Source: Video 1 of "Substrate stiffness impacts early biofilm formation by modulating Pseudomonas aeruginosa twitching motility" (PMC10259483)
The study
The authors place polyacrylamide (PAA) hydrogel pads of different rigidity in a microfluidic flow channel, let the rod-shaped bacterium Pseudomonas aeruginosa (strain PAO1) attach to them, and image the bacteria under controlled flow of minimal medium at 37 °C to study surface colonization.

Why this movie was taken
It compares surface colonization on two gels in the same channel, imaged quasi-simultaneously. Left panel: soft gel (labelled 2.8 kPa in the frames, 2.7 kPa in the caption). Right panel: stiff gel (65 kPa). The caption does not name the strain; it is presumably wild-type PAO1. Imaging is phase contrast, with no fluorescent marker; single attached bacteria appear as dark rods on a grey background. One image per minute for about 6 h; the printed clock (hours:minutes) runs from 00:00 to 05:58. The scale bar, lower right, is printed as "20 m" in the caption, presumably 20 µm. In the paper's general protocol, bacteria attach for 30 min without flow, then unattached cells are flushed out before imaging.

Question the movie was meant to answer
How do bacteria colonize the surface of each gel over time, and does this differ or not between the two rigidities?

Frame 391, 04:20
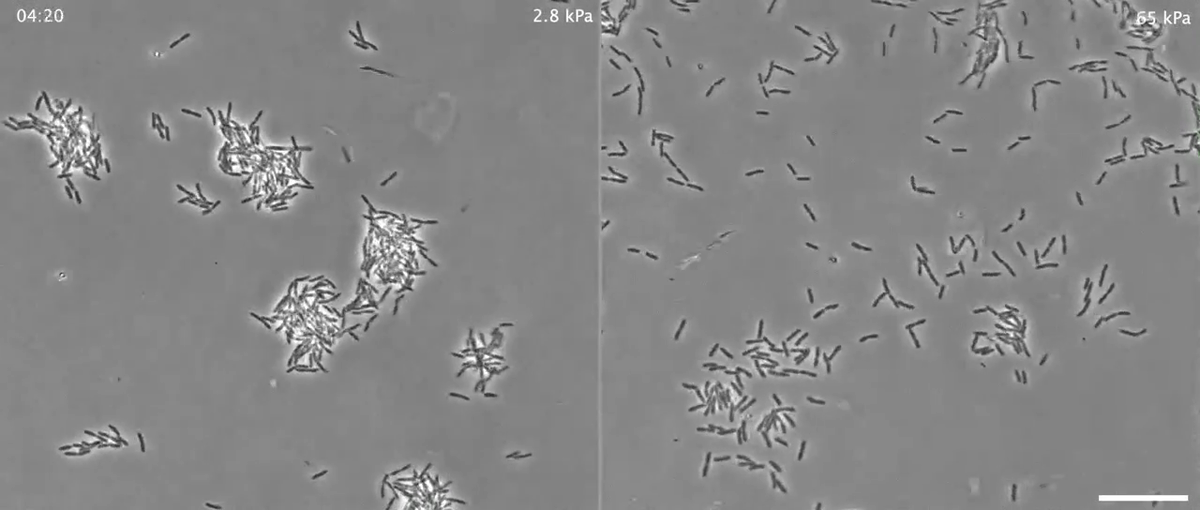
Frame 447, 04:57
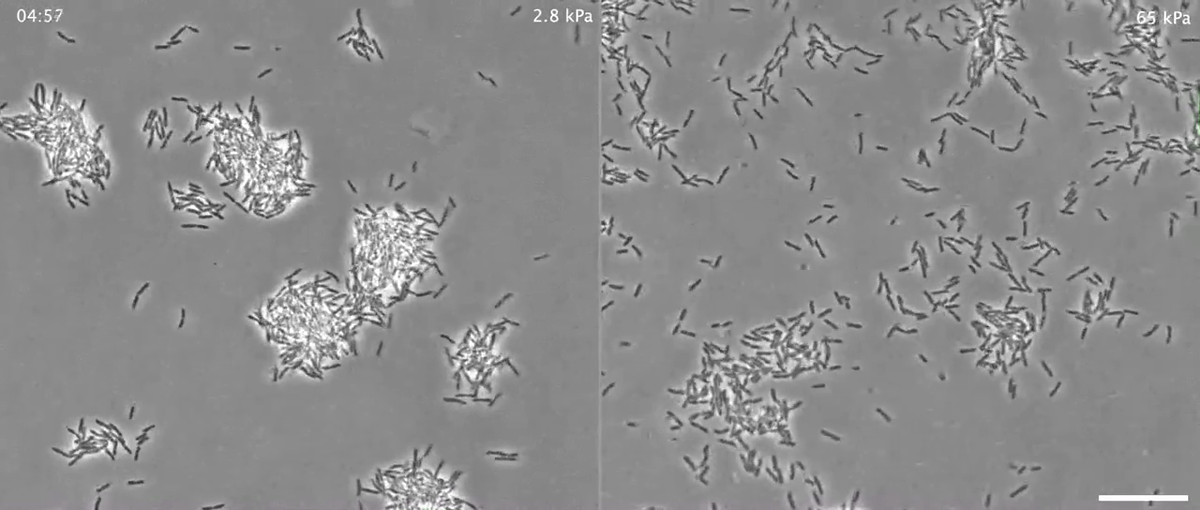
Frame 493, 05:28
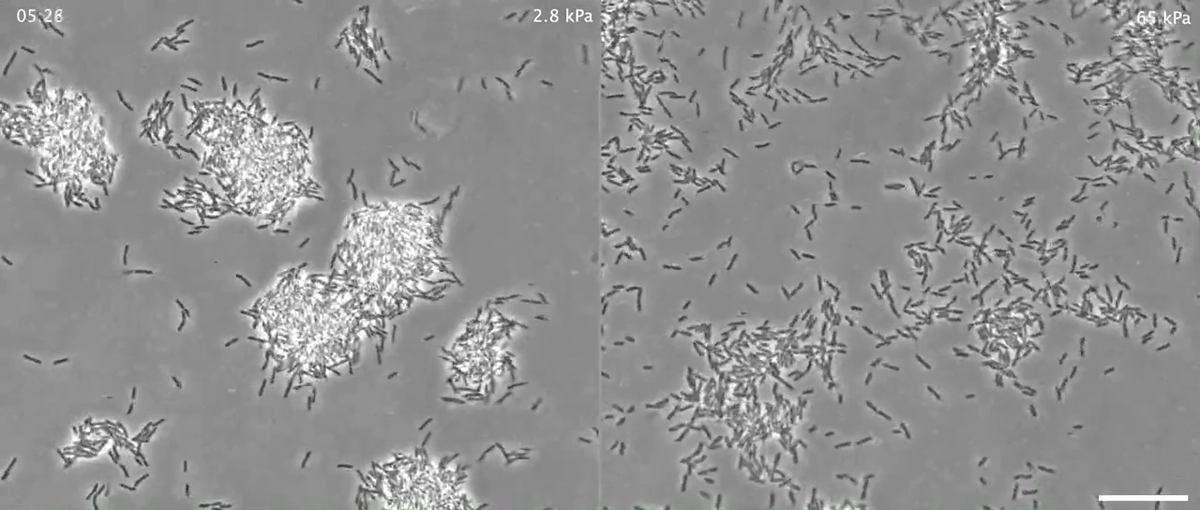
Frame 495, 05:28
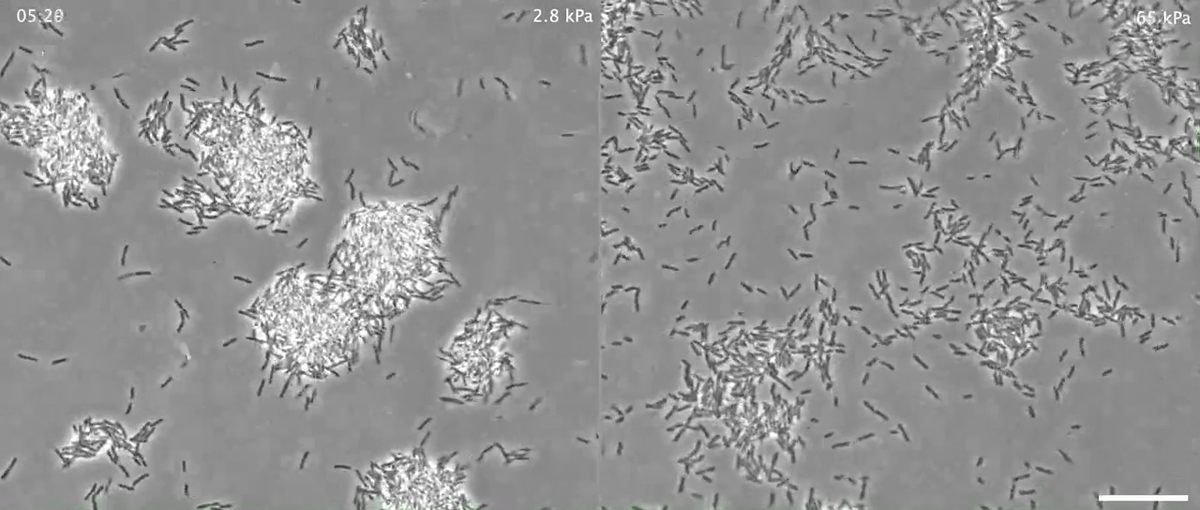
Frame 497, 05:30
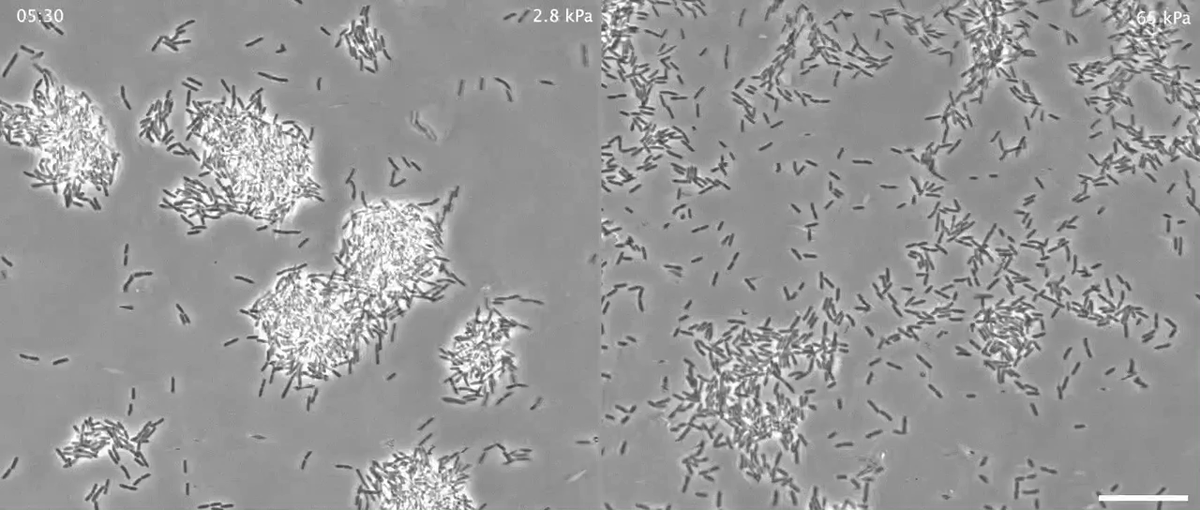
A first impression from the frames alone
Late settlers on the soft gel spread out where early settlers clustered. Seen: a lone rod near the colony tip at 04:16-04:26 is followed by two side-by-side rods at 04:36 and about four or five separated cells by 04:56. Across the field, cells between colonies rise about sixfold after 04:20, many spaced apart. The lone settlers of 01:32 and 02:47 instead produced touching clusters. Inference: cells shed from colonies may be in a different state, or earlier visitors or colonies may have deposited matrix that changes how the soft gel can be crossed, so the rigidity contrast could fade with conditioning. Landing alone could also create the spacing, and the lineage near the colony tip is not proven.

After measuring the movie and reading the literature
Late scatter on soft gel is mostly landings
In one soft-gel field, most spaced bacteria seen late (38 of 44 traced) first appeared singly on bare gel, and the late pairs that could be followed did not measurably separate more than early pairs, so the movie gives no sign that the gel became easier to cross.

On soft gel, early Pseudomonas founders make compact colonies because sisters barely move apart. The first reader saw spaced cells late on and suggested that shed cells differ, or that matrix makes the gel easier to cross. The needed test is whether sisters born late separate more. Source of the landers, matrix on this gel and fresh-versus-used gel are untested and cannot be tested here.

The scatter is real: objects away from colonies rise from 5 to 62 between frames 390 and 538. The chosen example is real in part. A rod lands near a colony, divides, and its daughters do part by 1-2 um, but the later group also contains colony-tip cells and a newly appearing rod.

The change in behaviour is not shown. Five of 18 late pairs exceed 1.5 um, against 3 of 12 early ones. Restricting to the 14 divisions whose mothers landed late gives 3 of 14; they do not differ from early pairs (P = 0.33) but do differ from late stiff-gel pairs (40 of 69, P = 0.001). The interval on the early-late difference is about plus or minus 0.3, so a moderate change remains possible. One-minute steps stay at 0.16-0.19 um.

Arrival explains most spacing. Of 44 isolated late cells, 38 first appear on bare gel and 5 trace to a colony or family; appearances are no closer to other cells than random points. Strict landings are 1, 10, 8 and 25 in successive periods. Against this, 8 of the 38 traces include a likely division, so some spaced cells are separated daughters; 5 of 18 late pairs lost a sister versus 1 of 12 early (P = 0.36); and two colony-edge pairs parted clearly.

The source paper's pictures agree. A mutant without twitching also has lone cells between colonies at 5 h, so crossing the gel is not required. At 500 min the soft gel carries many small touching clusters. Soft gel between colonies is unstained for matrix at 8 h. At 370 min lone cells of both colours lie among one-colour families, and clustering remains high. The text calls attachment rare only at early times. In the parts read, late landing is pictured but not measured.

What is left as new is a count in one field. That landers come from growing colonies is inferred. The finding is ordinary: late settlers arrive apart, and the few that could be followed behave, within wide limits, like early ones.

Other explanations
1. Matrix or conditioning eases crossing of soft gel (about 4%). For: 5/18 late pairs exceed 1.5 um; 5-min steps were smallest in the first period. Against: 3/12 early pairs do too; steps do not rise in the late period; stained soft gel between colonies lacks EPS at 8 h. Matrix was not stained in this movie.
2. Late daughters detach or hop more (about 12% as a contributor). For: 5/18 versus 1/12 lost, 8/38 traces with a division, the flagship family. Against: P = 0.36; no excess of appearances close to other cells; the paper finds 35% of bacteria detach before dividing on all rigidities early on.
3. Cells leave colonies by crawling (about 3% as main source). For: 5/44 traces, 3/18 pairs. Against: 38/44 appear on bare gel.
4. Drift, repeats, focus (about 1%). Repeats removed, panels registered; inspected strips show empty gel then a rod, though late focus is poorer.

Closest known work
PMC10259483 (source, opened in part): nearest. Same gels, low soft-gel motility, clonal colonies, detaching daughters, late scattered cells pictured. Left over here: only a count of landings and sister gaps in one field. PMC10127718 (opened, passages): on long-chain PEGDA gels biofilms form 'by division and local attachment in the vicinity of founder cells'; same mix of division and attachment, but mesh size is varied, and here landings were not nearer cells than random points. PMC10564899 (opened, passages): gel mechanics alter detachment of newly attached cells in the first hour; no late re-seeding in what I read. PMC6615863 (not opened, abstract opening only): two surface-sensing subpopulations, a lead for rival 2.

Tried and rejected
First division detector could score a lost sister as touching; replaced in a check. Whole-panel object counts included colony edges; replaced in a check. Splitting divisions by clock time mixed in early and colony-edge families; retraced by origin in a check. My earlier phrase '60-fold' landing rise rested on one early event and is withdrawn; I give 1 and 25 events. Earlier I cited the pair at frame 418 as a late settler; it landed at 339 and is dropped.

